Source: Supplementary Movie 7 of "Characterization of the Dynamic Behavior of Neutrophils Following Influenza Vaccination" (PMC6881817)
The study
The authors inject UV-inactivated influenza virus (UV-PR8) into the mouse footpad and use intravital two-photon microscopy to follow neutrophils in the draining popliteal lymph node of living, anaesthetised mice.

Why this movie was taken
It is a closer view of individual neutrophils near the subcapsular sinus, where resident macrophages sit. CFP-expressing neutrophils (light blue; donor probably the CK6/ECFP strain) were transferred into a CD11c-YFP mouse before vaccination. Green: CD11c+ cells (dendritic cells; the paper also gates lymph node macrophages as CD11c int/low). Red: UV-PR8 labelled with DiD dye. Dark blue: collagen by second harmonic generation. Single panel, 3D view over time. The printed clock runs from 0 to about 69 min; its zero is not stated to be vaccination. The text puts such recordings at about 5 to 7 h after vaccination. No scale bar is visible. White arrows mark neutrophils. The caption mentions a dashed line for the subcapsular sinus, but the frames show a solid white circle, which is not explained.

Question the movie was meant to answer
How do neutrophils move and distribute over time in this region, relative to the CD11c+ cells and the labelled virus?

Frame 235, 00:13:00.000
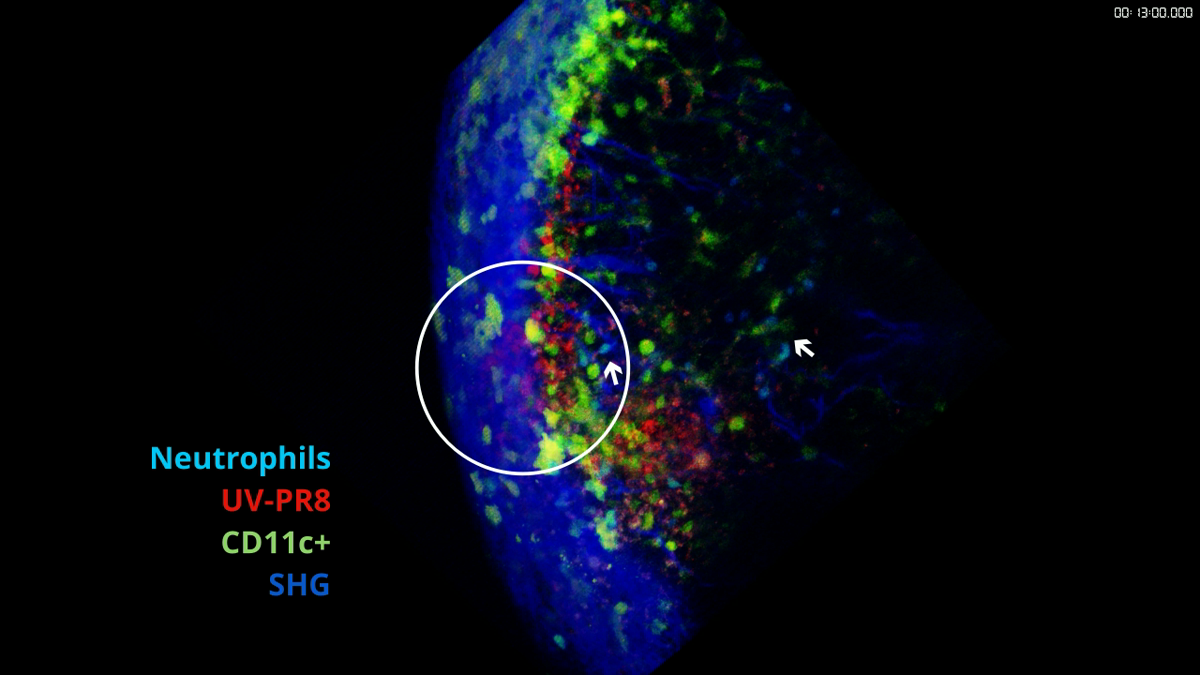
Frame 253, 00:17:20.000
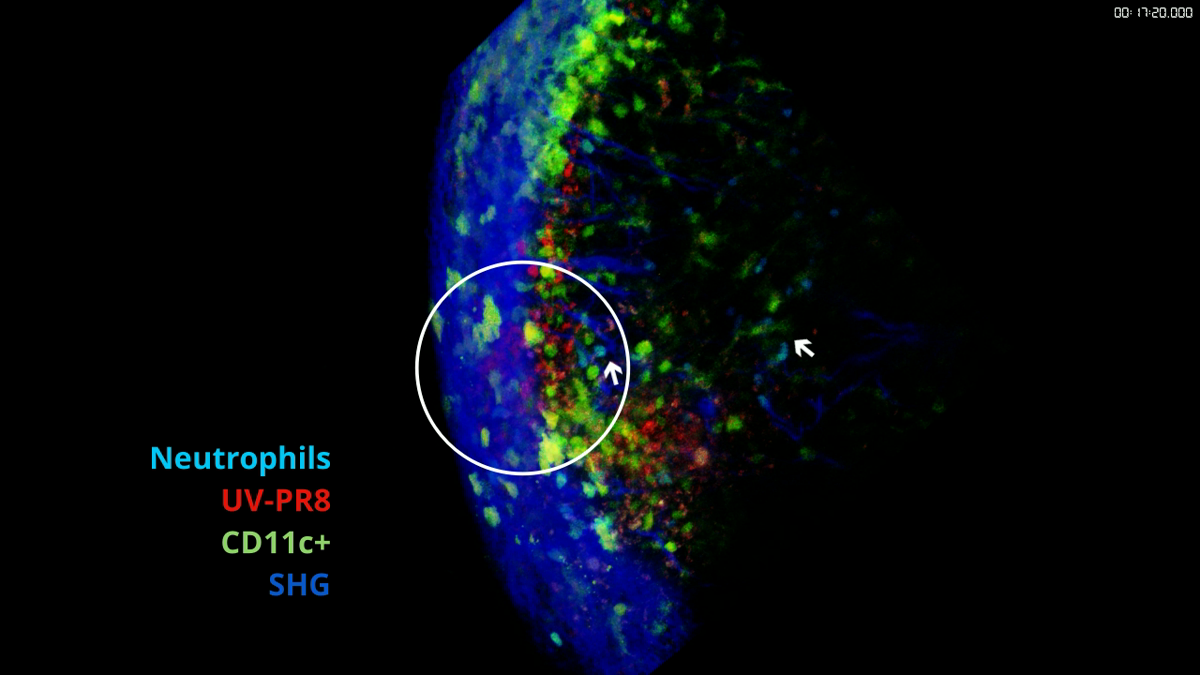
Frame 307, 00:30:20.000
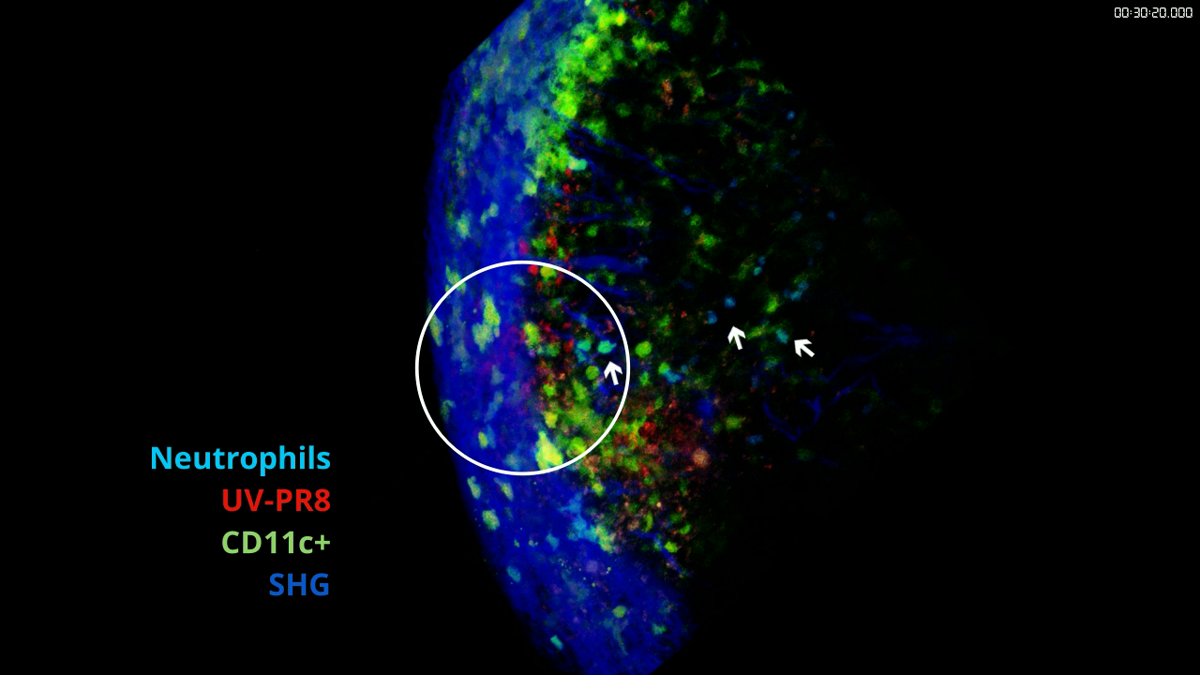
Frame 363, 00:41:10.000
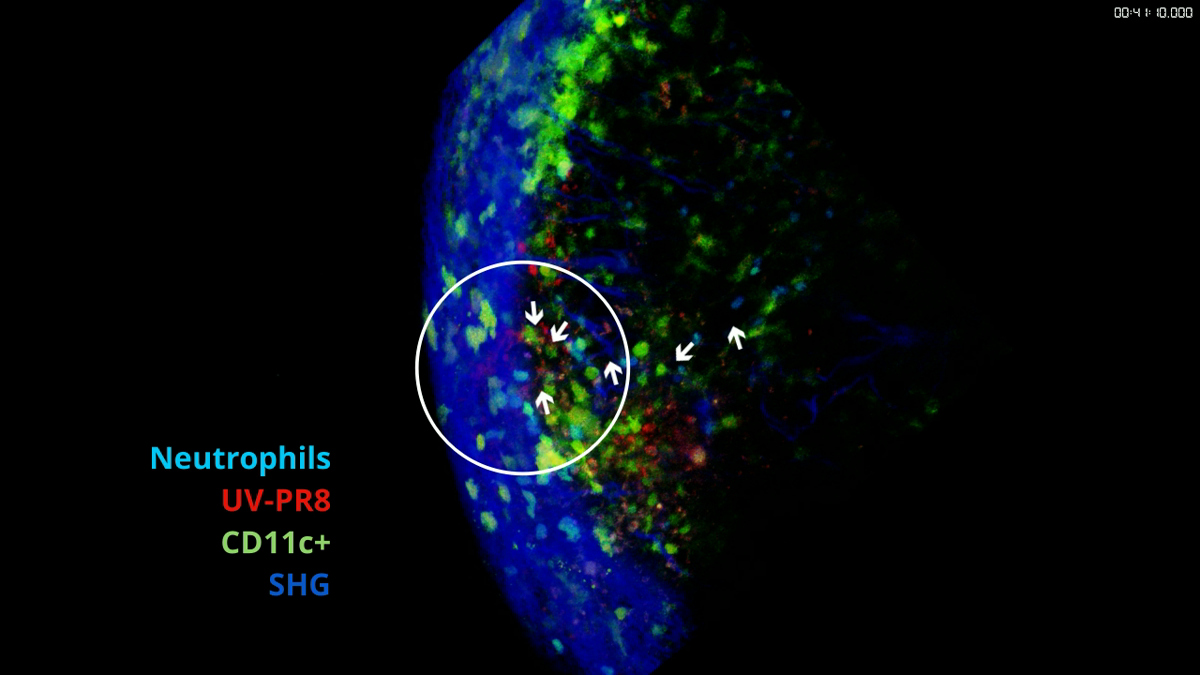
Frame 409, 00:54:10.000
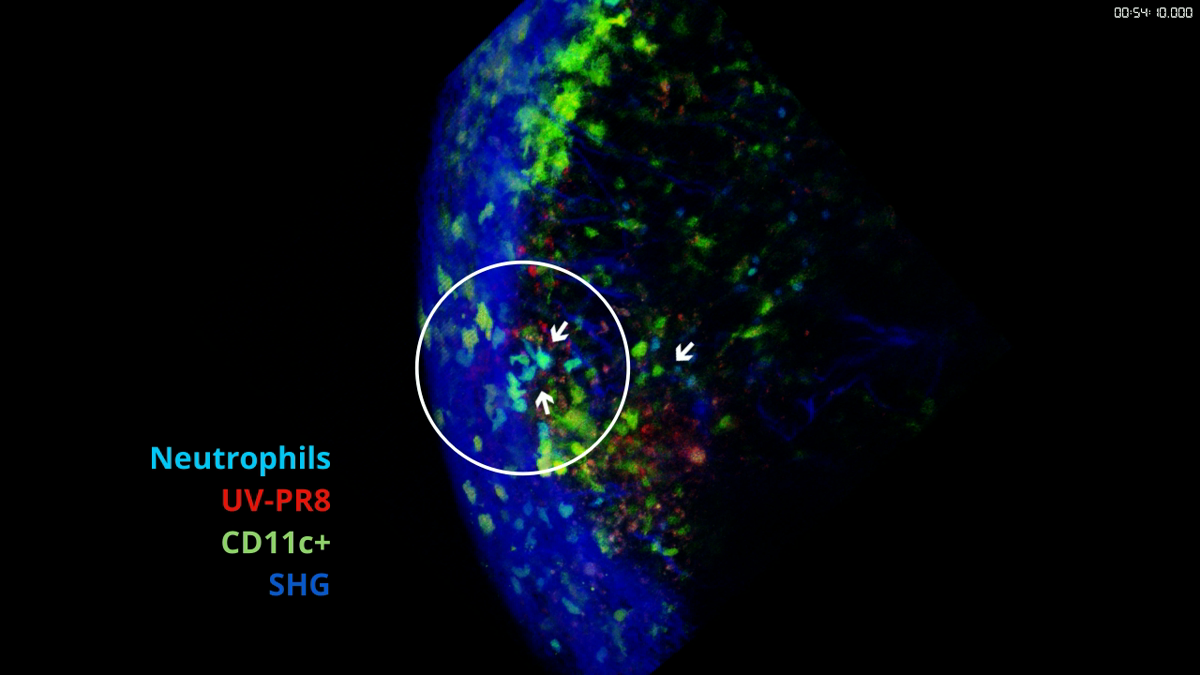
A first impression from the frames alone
A first CFP+ accumulation fails while a later one persists. Frames: neutrophils gather in an irregular patch here at about 22 min, before any enter the later swarm site. The patch breaks up between about 32 and 43 min, and several bodies shift along the margin toward the large CD11c+ cluster. The later swarm lasts to the end of the recording. Inference: the two sites may differ in cue strength or crossing of an amplification threshold, or the stronger site may draw cells from the weaker one. Depth change could remove some patch cells from view.

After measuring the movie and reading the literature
A small neutrophil cluster disperses before a lasting one
In one vaccinated mouse lymph node, a small clump of neutrophils formed at the node's edge and broke up within about 20 minutes, while a clump that formed later a short distance away kept growing and lasted to the end of the recording.

Two things limit this finding from the start: the cells cannot be followed in depth, and no cue was measured. What can be checked is whether one gathering broke up while another lasted, and it did.

After influenza vaccination, neutrophils gather into swarms under the lymph node capsule. In the lower patch a cyan index for CFP cells rises to 717 px at 24 min, stays near there to 28 min, and falls to 208 px by 48 min; its largest connected body shrinks from about 600 to 60 px. The later site is empty until 28 min, climbs to about 1,300 px and holds. Of the two accumulations that reach 350 px, one disperses and one persists; smaller, briefer ones appear at lower cut-offs. Tissue does not drift, a stationary cyan cell keeps its peak brightness, and the larger brightness steps fall outside the decline.

Only one fragment, perhaps two or three cells, could be followed up the margin to the large CD11c+ cluster; none could be followed into the swarm. Other cells separate where they are, and one body appears to travel the other way. The idea that the swarm pulled the patch apart is weak but not excluded: when the patch had lost half its signal, the swarm site held 0 to 23% of its plateau, depending on threshold, so the two processes overlap. Bodies leading into the swarm were already ahead of the fragment. Depth may add to the loss, since cells turn bluer and the size of the fall depends on threshold, but lateral separation is clear.

In both other vaccinated movies opened, a cluster disperses beside longer-lasting ones; in Movie 6 it loosens and re-forms first, and in Movie 4 the larger cluster also declines late. Before vaccination no cluster is seen and the paper plots no swarming.

The behaviour is already in print. The source paper reports cells switching between clusters and about 30 min of swarm resolution, though Figure 6I crops around the circled swarm. A review states that leaving clusters and re-routing to others is often observed in transient swarming; another says lymph node swarms may be small, large, transient or persistent. Zebrafish clusters also dissipate and re-form. The original lymph node paper could not be opened. The observation is real but ordinary; 'fails' is better read as 'transient'.

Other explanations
1. The later swarm drains the patch (about 15% as main cause). For: 1 fragment moves toward the CD11c+ cluster and margin signal rises as patch signal falls; patch half-loss at 34.7 min (4 of 5 thresholds) falls close to the swarm reaching 10% of plateau at 32.5-36.8 min. Against: at patch half-loss the swarm site holds only 0-23% of plateau, depending on threshold; at 28.2 min, just before the decline, it holds 0 px. Bodies leading into the swarm site were already at (541,433) at 34.7 min, when the fragment was at (567,502). No fragment was followed past the cluster. An invisible earlier cue is not excluded.
2. Depth change (about 15% as main cause). For: bluer, dimmer bodies; threshold-dependent loss. Against: bodies separate laterally and several stay visible.
3. Gain, bleaching, drift or editing artefact (under 5%). Large steps lie outside the decline; static-cell peak and registration are stable.
4. Chance overlap of cells in a traffic route (about 10%). For: movement in both directions. Against: a contiguous body lasts 5-6 time points.
5. Loss of the adjacent CD11c+ body or virus ends the cue (untested cause, compatible with the main reading). YFP beside the patch falls 5.0 to 3.9 relative to the whole frame from 24 to 50 min, but gradually and from before the patch.

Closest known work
Nearest opened: PMC9038224 (passages), a review saying migration out of clusters and re-routing to other clusters is often observed under transient swarming in infected mouse tissues, citing Chtanova 2008, Kienle and Lammermann 2016, Kienle 2021. Same behaviour; differs in stimulus (infection, not inactivated vaccine). Left as new: only this particular unmarked patch.
PMC6881817 (source, opened): swarm-to-swarm redirection and about 30 min resolution in the same experiment.
PMC7683517 (passages): neutrophils in draining lymph nodes form small, large, transient or persistent clusters (Chtanova 2008). Same organ and classes.
PMC8298094 (passages): zebrafish wounds, transient clusters under 1 h that dissipate and re-form, versus persistent swarms growing at least 1 h; different larvae rather than side by side.
PMC4401519 (passages): laser-injured mouse lymph node follicle, neutrophils swarmed and later moved away; single lesion.
PMC2569002 (Chtanova 2008): tried, not in the open collection; known here only through the reviews.

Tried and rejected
Drift: rejected, shifts 0.3 px or less. Bleaching or gain as cause of the main decline: rejected. Virus loss as specific cause: no support; red falls across the whole frame and the patch's share falls slowly. Following the fragment into the swarm: failed, it merges with the yellow CD11c+ cluster after about 41 min. Clean order 'patch fails before swarm begins': not upheld; the decline overlaps the swarm's onset. Uniqueness: not upheld; at a 250 px cut, 4 of 5 groups do not last, though three of those four are seen at only one or two time points. A window scan also finds x592 y324 going 154 > 387 > 71 px, and a site near the top whose peak coincides with the gain step and was not used.

